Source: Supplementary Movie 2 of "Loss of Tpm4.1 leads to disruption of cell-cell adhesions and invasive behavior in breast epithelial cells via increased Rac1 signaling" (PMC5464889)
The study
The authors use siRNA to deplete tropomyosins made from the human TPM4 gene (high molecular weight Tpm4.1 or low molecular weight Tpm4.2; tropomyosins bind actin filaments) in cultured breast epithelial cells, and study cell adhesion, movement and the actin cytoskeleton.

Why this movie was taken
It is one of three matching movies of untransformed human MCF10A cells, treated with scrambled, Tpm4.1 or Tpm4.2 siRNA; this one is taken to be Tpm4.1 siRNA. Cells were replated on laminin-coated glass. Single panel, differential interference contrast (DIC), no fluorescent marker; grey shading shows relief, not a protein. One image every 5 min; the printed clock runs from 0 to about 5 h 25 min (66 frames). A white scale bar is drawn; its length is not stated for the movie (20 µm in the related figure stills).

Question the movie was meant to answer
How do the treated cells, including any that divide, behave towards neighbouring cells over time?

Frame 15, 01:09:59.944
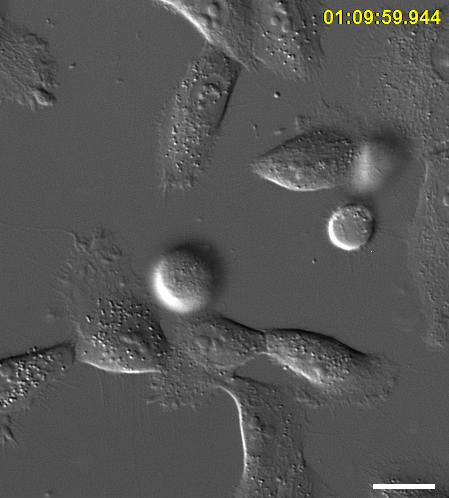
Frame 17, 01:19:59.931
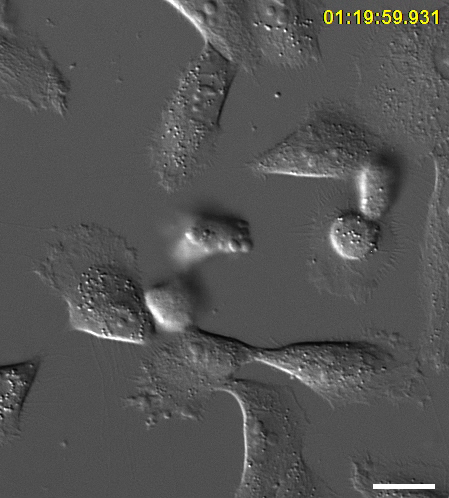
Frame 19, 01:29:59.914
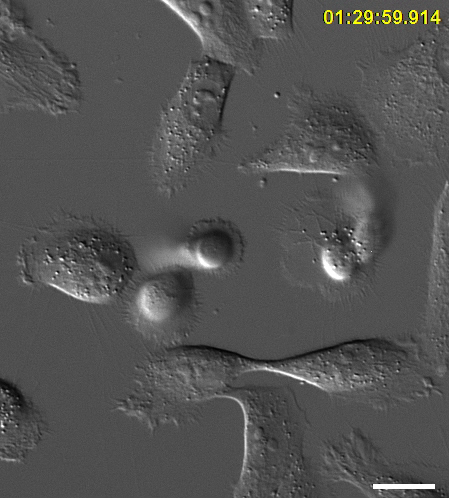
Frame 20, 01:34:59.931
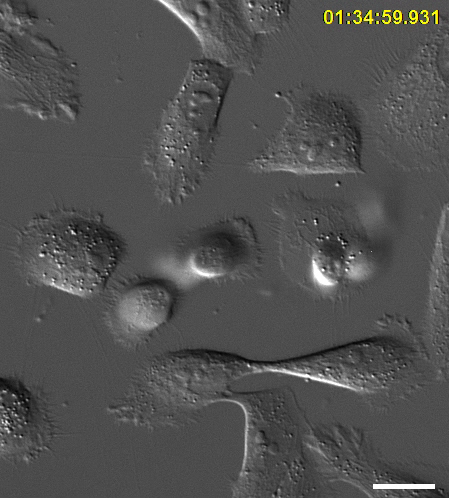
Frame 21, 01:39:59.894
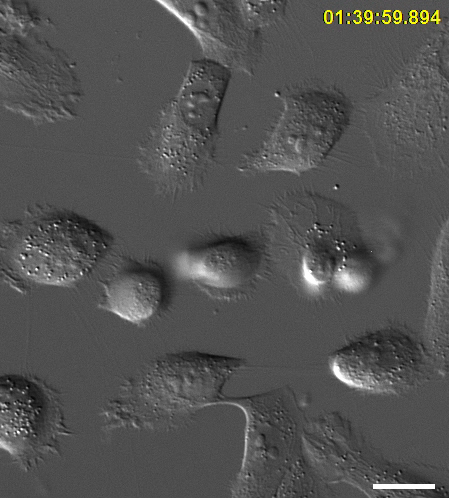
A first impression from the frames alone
Poorly attached daughter swings around her attached sister before landing. The frames show the blurred daughter above and slightly right of her attached sister at 1:10-1:20, beside her at about 1:40, and below-right to below at 2:00-2:20. This is a swing of well over a quarter turn, always on the same side, and it ends when she flattens. The notes followed the weak attachment but not this path. Non-adherent daughters can stay joined by a cytokinetic bridge. My inference is that the link acts as a hinge and lets the unattached daughter sample nearby laminin, so her landing site is set by the pivot as well as the division axis. Her brief reach toward the recoiled cell could also have pulled her round. A tall leaning cell seen in projection could exaggerate the angle.

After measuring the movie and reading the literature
Unattached daughter cell slumps beside sister, then lands
In one cell division, the poorly attached daughter appeared to swing about 130 degrees around her sister, but she first stretched and came down at the sister's side, and most of the remaining turn came from the sister crawling away.

The tests that would settle this, z-stacks and a midbody marker, cannot be run on single-plane DIC. What follows concerns one division out of four examined (two in this movie, one in each other movie).

When this cell divides, one daughter spreads on the laminin while the other goes out of focus above and to the right. The first reader saw the blurred daughter travel around her sister before landing and proposed a hinge at the cytokinetic link.

The travel is real. The line from attached sister to second daughter turns from +70 degrees at frame 15 to -60 at frame 28, clockwise with only tiny reversals, and the key angles hold in 8 of 9 analysis settings. Drift cannot produce a relative angle.

A simple hinge fits poorly. For ten minutes nothing turns. In frames 17-22 the daughter stretches into a column, aspect ratio up to 4, and comes to sit beside her sister. This gives 81 degrees, 66-75 of them from her own movement, while the distance between centres falls to 12 um. In frames 22-28 a further 48 degrees accrue, 38 of them from the sister crawling up and left. A blurred upper end sweeps about 90 degrees around the lower body in frames 20-24, nears a recoiled neighbour and shortens.

One measurement weakens this. At frame 20 the outline holds under half of the daughter's earlier signal; the rest is blurred above her. The sudden drop at frames 19-20 is therefore exaggerated, and a partial pivot of a raised body in frames 17-22 remains possible. A rod between the sisters is visible about frames 30-43; whether it is a cytokinetic bridge, or existed during the swing, is untested.

Rotation itself is ordinary. The second pair turns 76-89 degrees with both daughters attached; hand-read control pairs turn about 54 and 33 degrees. Neither control shows a daughter left out of focus, but each offers one division inside an island, so no claim about Tpm4.1 follows.

The source paper describes unstable cell-cell adhesion and shows this pair, unarrowed, in Fig 3B; I found no description or measurement of its path. The nearest opened result is in MCF10A cells with oncogenic Ras, where oblique division leaves one daughter on the substrate and correction is slow. What is left as new is the detailed in-plane path of one daughter.

I favour tilted division with late correction, followed by sister migration (about 70%). Cause, adhesion and the role of any link remain inferred.

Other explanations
(a) Hinge on the cytokinetic link, pivot sets the landing site (first reader): about 20%. For: sisters stay close, a rod is visible later, and B herself accounts for 66-75 degrees. Against: no link resolved in frames 17-27; no turn in frames 15-17; distance and shape change strongly; 38 of the last 48 degrees come from A. Corrected distance stays 16-19 um in frames 17-20, so a partial pivot is not excluded.
(b) Pull or recoil from a neighbour as main cause: about 10%. For: B's upper end lies against the upper neighbour in frames 15-19; the tip points at the lower right cell in frames 24-25. Against: B leaves the upper neighbour, and most of the turn precedes the approach to the lower right cell. No force was measured.
(c) Swapped identities: below 5%. A keeps her granules and lamella; B's outline is continuous to frame 19. The frame 19-20 step is the weakest link.
(d) Drift: cannot create the relative angle; correction leaves the split unchanged.
(e) Ordinary crawling: contributes. The attached second pair turns 73/60 to -16 degrees.

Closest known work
PMC7614879 (opened), nearest. MCF10A: oncogenic Ras gives oblique spindles and midbodies; only one daughter keeps substrate contact and respreads fast; controls correct to side by side within 21 min of anaphase, Ras cells take much longer. Same: cell line, unequal landing, slow correction. Different: Ras rather than presumed Tpm4.1 depletion; X-Z tilt measured. Left as new: the in-plane path and sweeping raised end of one daughter.

PMC4949487 (opened): mitotic focal adhesions set spindle tilt; one daughter shorter and better attached in HeLa. Different: small angles, no landing path.

PMC10729819 (opened): low-density MCF-10A divide with blebbing and unequal daughters. No landing path in passages read.

PMC10104879, PMC5702049 (abstracts only): mitotic integrin adhesion; basal tethering and sister separation in organoids. Related in theme only.

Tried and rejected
Rigid constant-radius hinge over the whole event: rejected. Fixed base with only a leaning top throughout: rejected, B's centre moves about 30 um in frames 17-22. My earlier claim that the bulk relocates within 15 min (frames 17-20): withdrawn, because over half of B's signal is missing from the frame-20 outline; replaced by frames 17-22. My earlier 42-degree share for A over frames 20-28: replaced by 38 of 48 over frames 22-28. Rotation as a sign of poor attachment: rejected. Tpm4.1-specific swing: untestable with one island division per control movie. Small-particle drift test for frames 15-29: inconclusive. Threshold-200 outlines failed in frames 15, 24, 28, 29.

